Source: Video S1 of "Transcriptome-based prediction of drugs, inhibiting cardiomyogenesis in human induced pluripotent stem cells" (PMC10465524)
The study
The authors differentiate human induced pluripotent stem cells towards cardiomyocytes in a monolayer, by first activating (CHIR) and then inhibiting (IWP2) Wnt signalling. They add known teratogens or non-teratogens during the first 24 h and examine gene expression and the cells present at day 14.

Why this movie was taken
It is the control, without test compound, for comparison with treated cultures (the text identifies it; the file caption says only "Video S1", and whether the control contained the DMSO solvent is not stated). The cells are a transgenic IMR90 iPSC line, differentiated to day 14 and imaged live on an EVOS fluorescence system. Green is copGFP-tagged ACTN2 (alpha-actinin), a protein enriched in sarcomeres, the smallest contractile units of cardiomyocytes. Single panel, one field, 131 frames; the frame interval is not given and no clock is printed. Scale bar 100 µm.

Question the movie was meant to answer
How is the ACTN2 signal organised in control cells at day 14, and does the culture show contractile movement, and if so with what rhythm and extent?

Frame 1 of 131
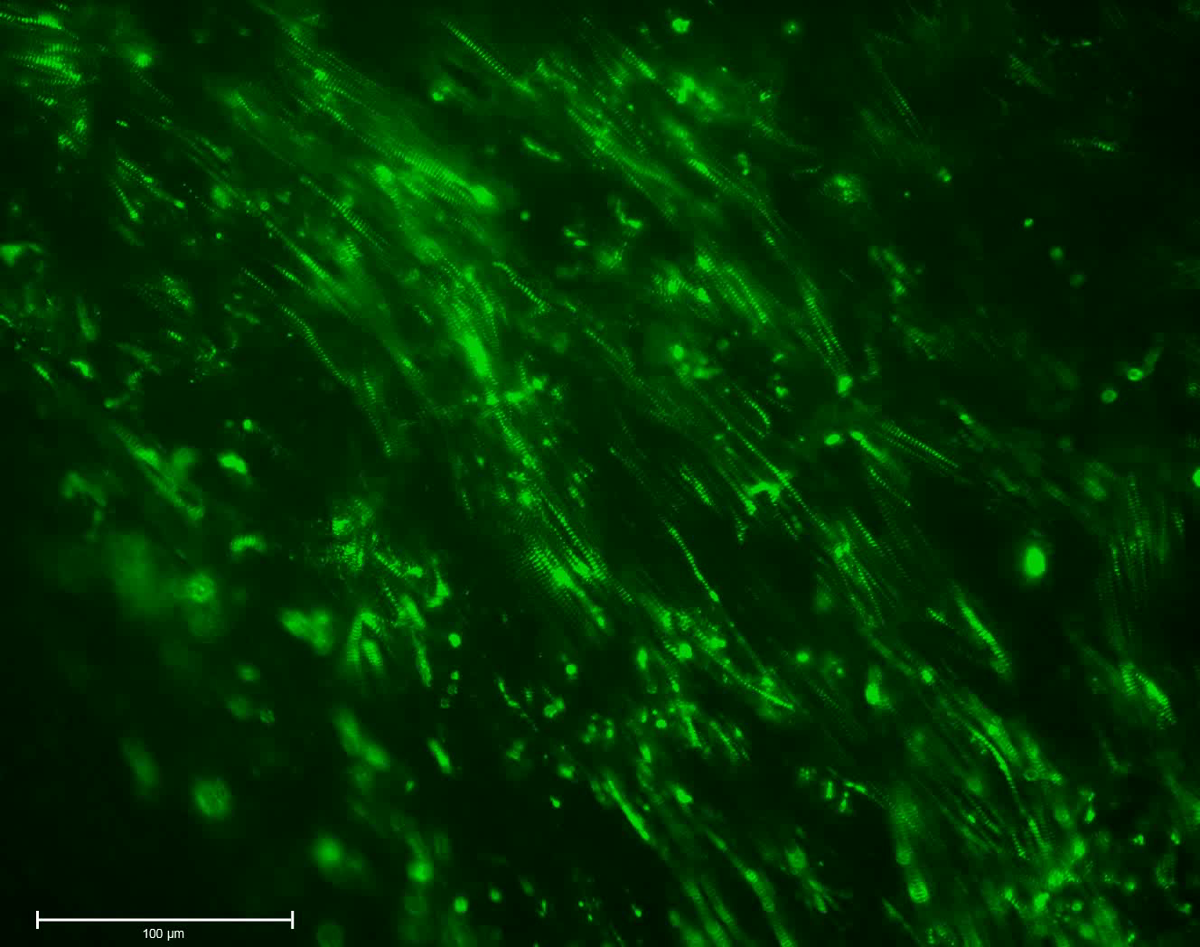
These human iPSC-derived cardiomyocytes, at day 14 after Wnt activation and then inhibition, have built the contractile apparatus that the movie will test. ACTN2 cross-links the ends of actin filaments at the Z-discs, so each bright bar marks the border between two sarcomeres, and a row of bars is a myofibril. In cardiomyocytes generally, an action potential lets calcium enter and triggers its release from internal stores; myosin then pulls on actin, drawing the Z-discs together, and gap junctions pass the excitation between cells. This control, without test compound, sets the reference for structure and beating against which teratogen-exposed cultures can be judged.

Many cells already carry striated myofibrils, with Z-discs mostly 1.6–2.1 µm apart. About two thirds of the striated bundles run within 25° of one shared diagonal, which should let their forces add up, though near one edge they turn to another direction. Organisation is uneven: elsewhere ACTN2 sits in short fragments, compact clumps and rounded bodies, probably a mix of immature or poorly assembled fibrils and rounded or dying cells, some out of focus. Dark areas may hold ACTN2-negative cells, which this marker cannot show. The sharp bars suggest little movement during this exposure, but one frame cannot tell whether the cells are resting or between phases of a beat.

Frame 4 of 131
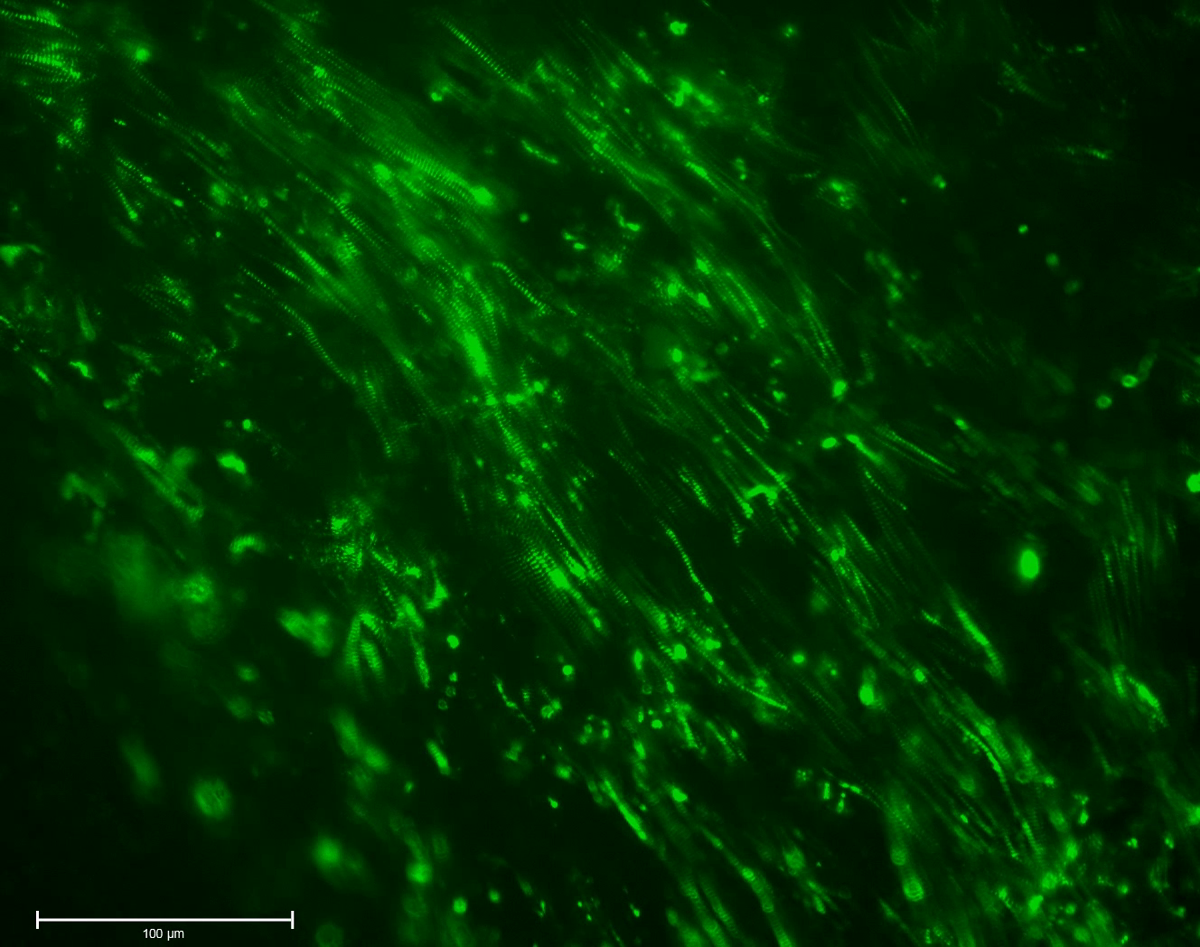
The cardiomyocytes on one side of the field contract, the first evidence that this control culture beats. The tissue on that side shifts about 3–4 µm toward the middle of the field between the first two frames; by the current frame it has come back roughly a third of that distance, while also sliding up to about 2 µm sideways, so that it moves along the main myofibril diagonal. The opposite side barely moves, so this is local deformation of the sheet, not stage drift. A rounded, unstriated body travels with its neighbours, probably pulled passively through shared adhesions or matrix.

The tissue between the mobile and the still side is compressed by the shift, as expected if cardiomyocytes within this part of the sheet shorten. The partial return fits what is known of cardiac muscle, where relaxation waits for calcium to be pumped away, but the recording probably skips a frame or two at the first step, so the speed of the pull cannot be judged. Several myofibrils in the moving region lose crisp Z-disc bars after the pull, probably through motion or focus change rather than disassembly. Sarcomere shortening itself is not resolved here. The still side may be non-contracting or firmly anchored, and one incomplete beat gives no rhythm.

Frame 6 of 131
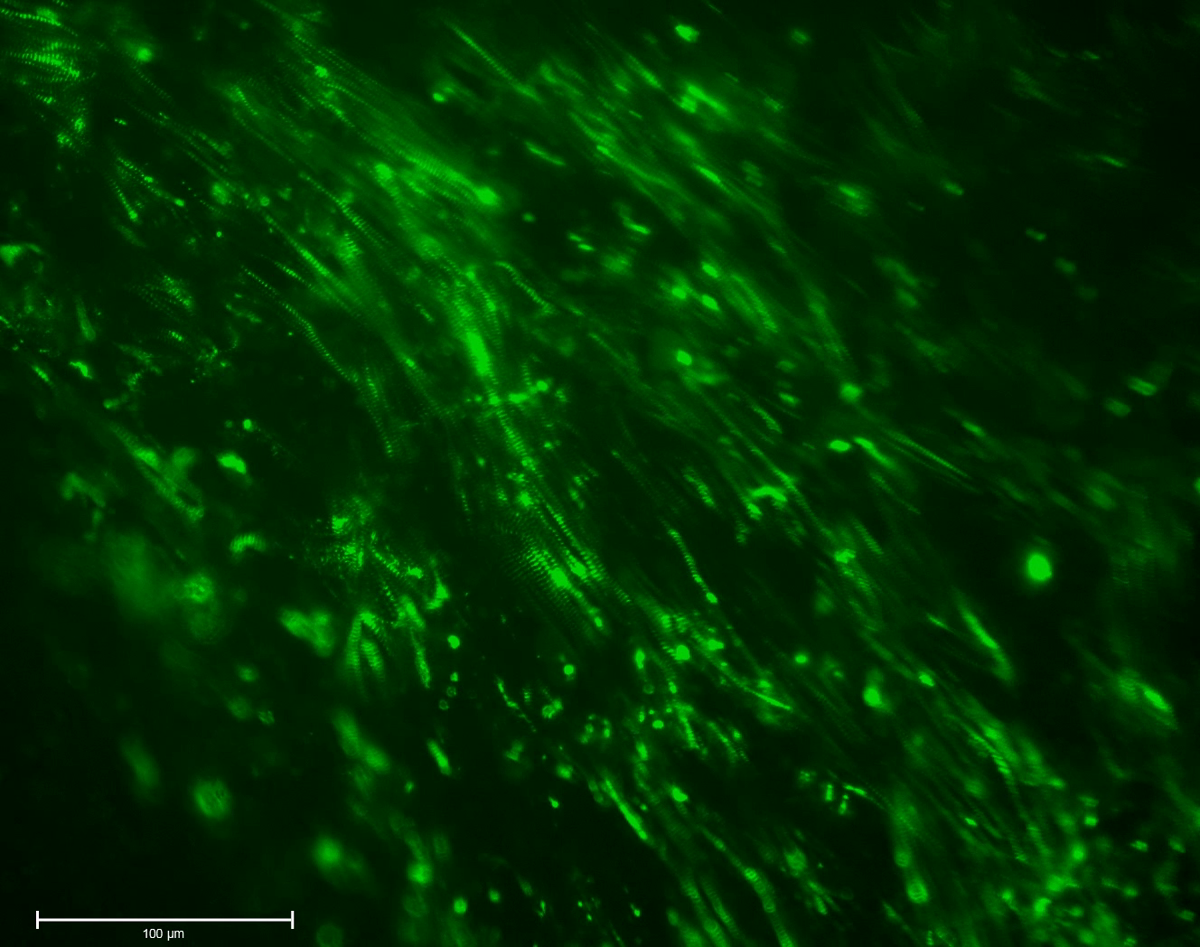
The cardiomyocytes on the mobile side of the sheet move abruptly again, this time outward, probably pulled by a contraction centred beyond the field. They creep less than 1 µm outward at first, with crisp Z-discs, then jump up to roughly 4–5 µm within one frame at the outer side. Displacement fades to about 1 µm near the centre and to almost nothing on the opposite side, where myofibrils stay sharp. The tissue between must therefore be stretched, so at least some of these cells are probably being pulled passively rather than shortening.

Rounded bodies smear along the direction of travel and Z-discs blur together, so rapid movement, perhaps with a change of focus, explains the lost striations better than ACTN2 disassembly.

This opposite movement begins while the mobile cells are still 2–3 µm from where they lay in the first frame, and it carries those at the outer side well past that position. It therefore interrupts the recovery from the inward pull rather than completing it, and looks like a second pull from another place. The rhythm remains unknown.

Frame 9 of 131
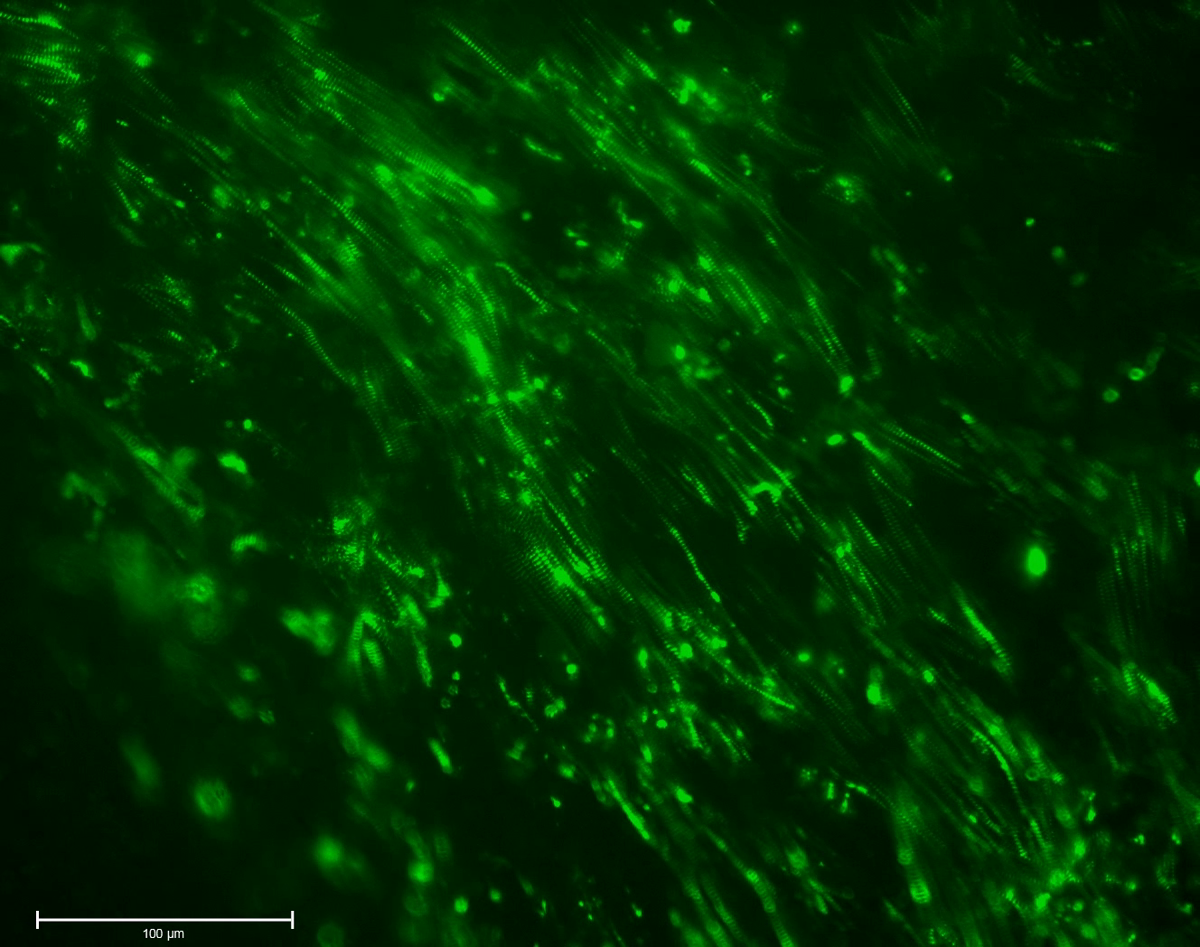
The mobile side of the sheet reaches the end of its outward pull and then recoils, completing the relaxation half of a beat. Rounded bodies there move about 2 µm farther outward in the first frame, return roughly 2–4 µm in the next, then slow to 1–2 µm. The opposite side stays nearly still. This slowing return fits force falling as calcium is cleared and myosin detaches, while stretched titin, membranes and matrix probably help pull the tissue back, though none of these is visible here.

The cardiomyocytes regain crisp Z-discs across the central and outer regions as movement slows, including a bundle near the outer edge running across the main diagonal. Their return within three frames confirms that the striations were blurred, not disassembled. Rounded bodies also sharpen into rings, so the beat probably moves cells through the focal plane as well as sideways.

The recoil brings the cells back to within about 0.5 µm of where they lay in the first frame. That frame was therefore near rest, and the first inward shift was a pull of its own rather than recoil from an earlier beat. One beat thus seems to contain two pulls in different directions, but without a second cycle the rhythm remains unknown.

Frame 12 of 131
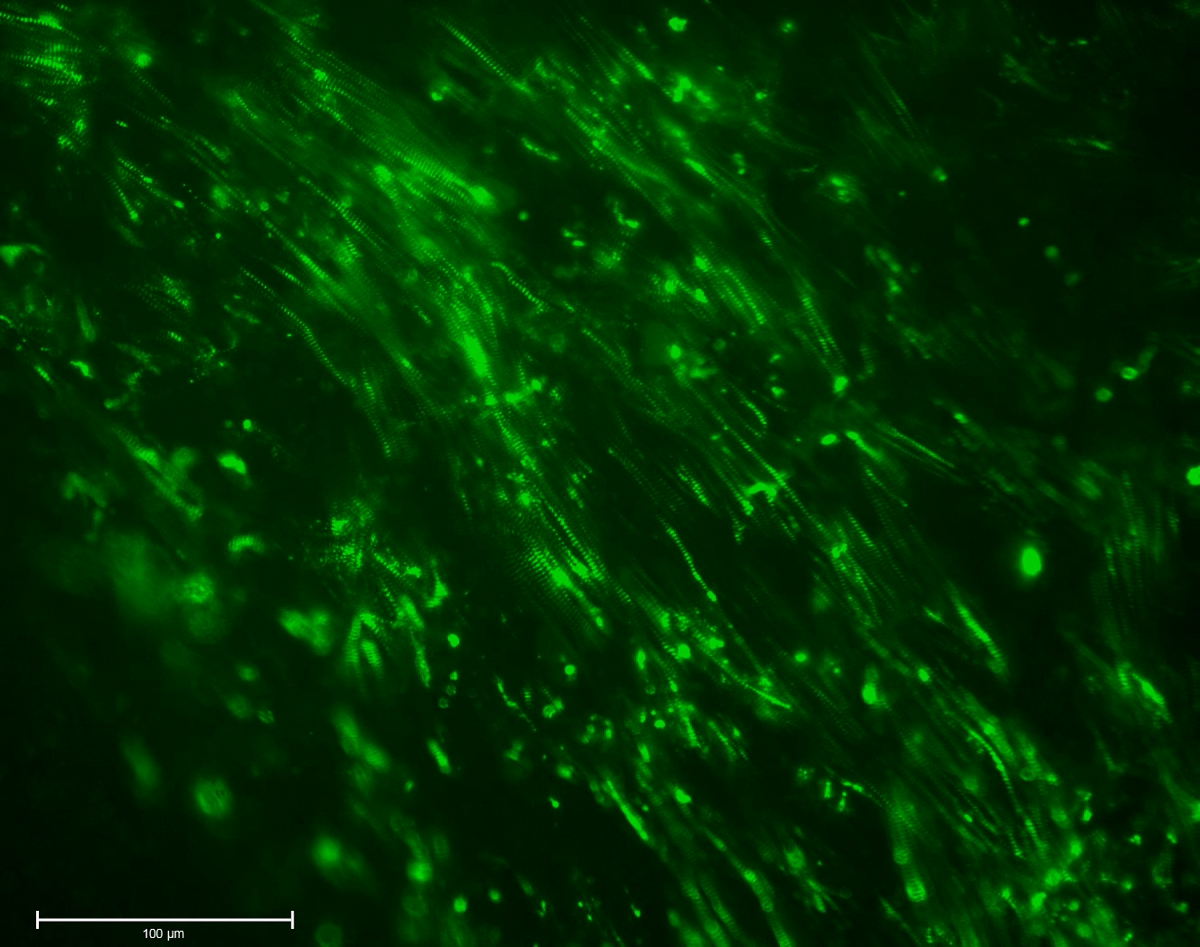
The cardiomyocytes on the mobile side finish relaxing and then seem to start another pull, this time inward. Rounded bodies there creep about 0.5 µm per frame for two frames, with crisp Z-discs, then step roughly 1–2 µm in the last frame. At that step, two neighbouring myofibrils inside the mobile region lose their separate bars and the bundle near the outer edge softens, again a sign of rapid movement. Over the three frames the cells move inward by about 2.5 µm near the outer edge, just under 2 µm through much of the middle and almost nothing on the opposite side.

A fading recoil should not speed up again, so active shortening within or inward of the mobile region is more likely. Inward and outward pulls may come from separately timed groups of cardiomyocytes, which is still a guess. The cells are only about halfway to the position that the first inward shift reached at frame 2, so if this is the same step, the cycle takes slightly more than 10 frames. One repeat cannot establish a rhythm.

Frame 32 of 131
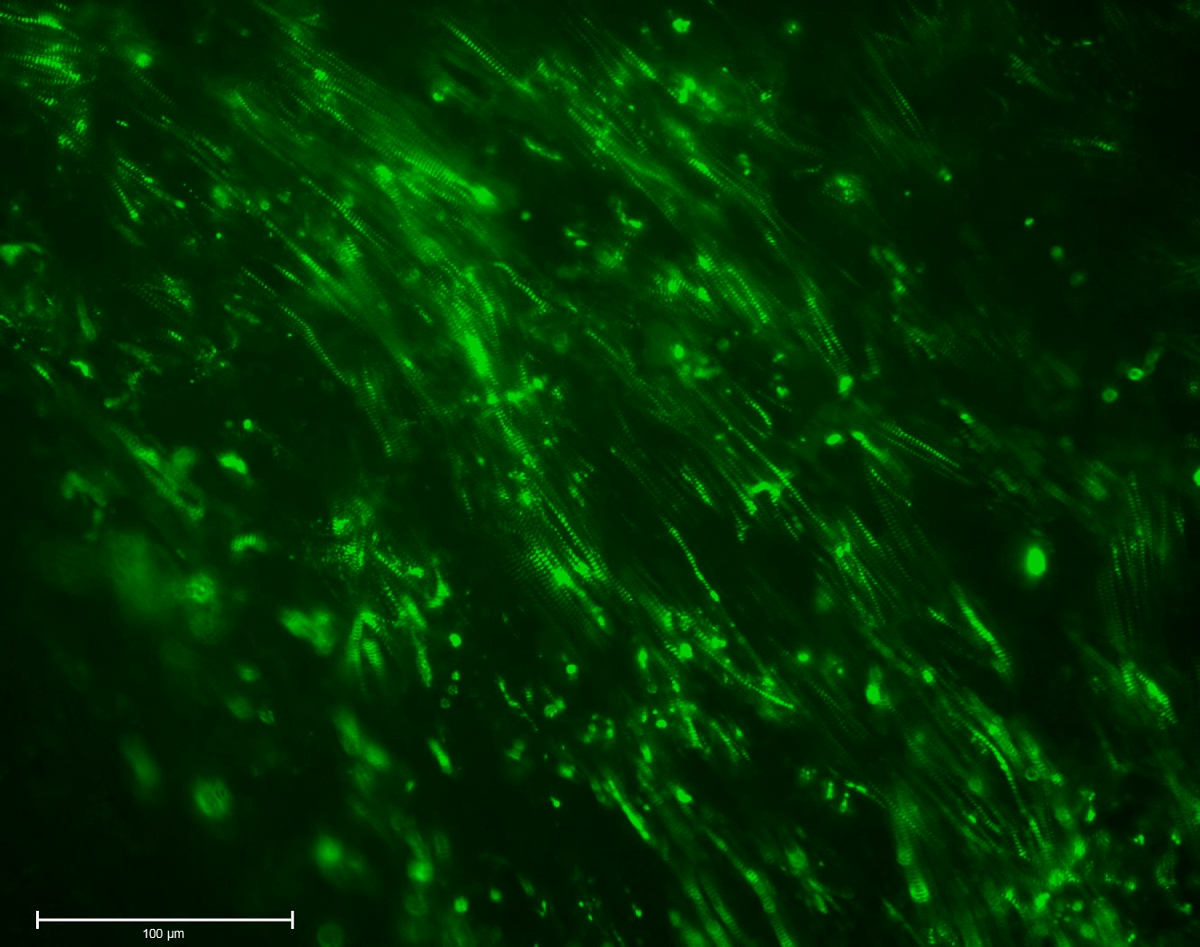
The cardiomyocytes keep beating in a repeated two-step pattern: the mobile side is pulled about 3.5 µm inward, creeps back by a different, oblique path that leaves it still 2–3 µm off rest, is pulled outward to typically about 5 µm beyond rest, and up to 7 µm at the outer side, then recoils. The cycle covers about 11 frames, although the unknown frame interval prevents conversion to beats per minute.

The outward pull follows a slower return and goes well past rest, so simple elastic rebound is unlikely. Two cardiomyocyte groups, one probably beyond the field, may be contracting in turn. The outward extreme lags the inward one by about 0.4 of a cycle, which seems long for good gap-junction coupling: in other control iPSC-cardiomyocyte monolayers excitation travels at about 9–11 cm/s (PMC7844414), enough to cross this field within about 5 ms. Weak coupling, a long detour or separate pacemaking is possible. Calcium or voltage imaging would be needed to tell.

The same myofibrils blur at the outward pull and regain crisp Z-discs at rest, so ACTN2 organisation persists through repeated loading. The opposite side remains nearly still.

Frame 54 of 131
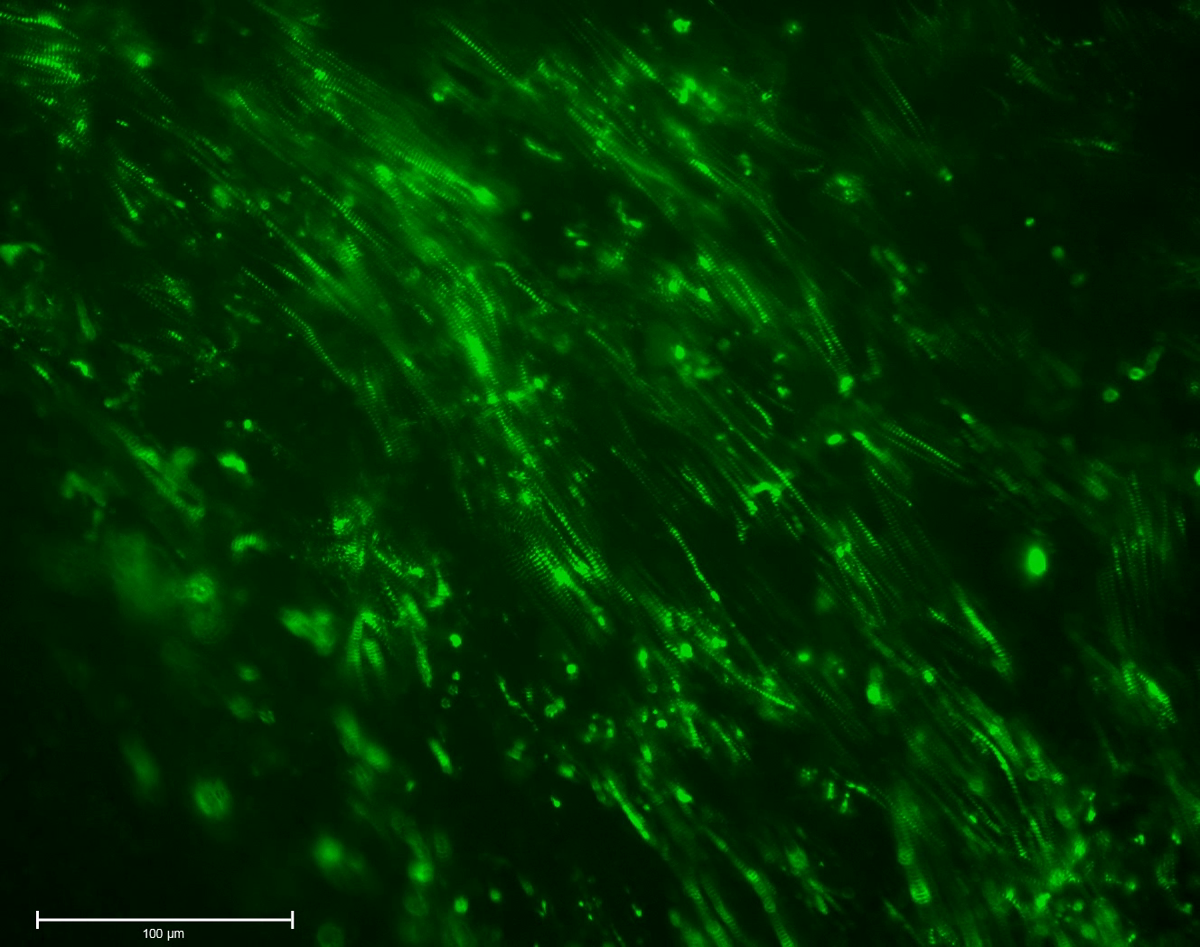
The control cardiomyocytes keep a steady beat: the sheet is in nearly the same position at frames 32, 43 and 54, so two cycles of 11 frames fit to about one frame. Myofibrils return with the same Z-disc pattern and no obvious loss of ACTN2 signal, so repeated loading has not visibly damaged them.

Cells on the mobile side follow a loop rather than one line. Rounded bodies there move about 4 µm inward, swing back along the main myofibril diagonal, are then pulled outward and obliquely to about 5 µm beyond rest, less toward one end of that side and up to 7 µm at the other, and recoil. Two differently placed contracting groups would explain the loop. A single slow wave crossing the field fits less well, because each jump reaches the whole mobile side within about half a frame, although passive pulling through attachments could hide a slower spread of excitation.

Z-discs blur during the inward pull but are crisp at its extreme, pointing mainly to motion blur in that phase.

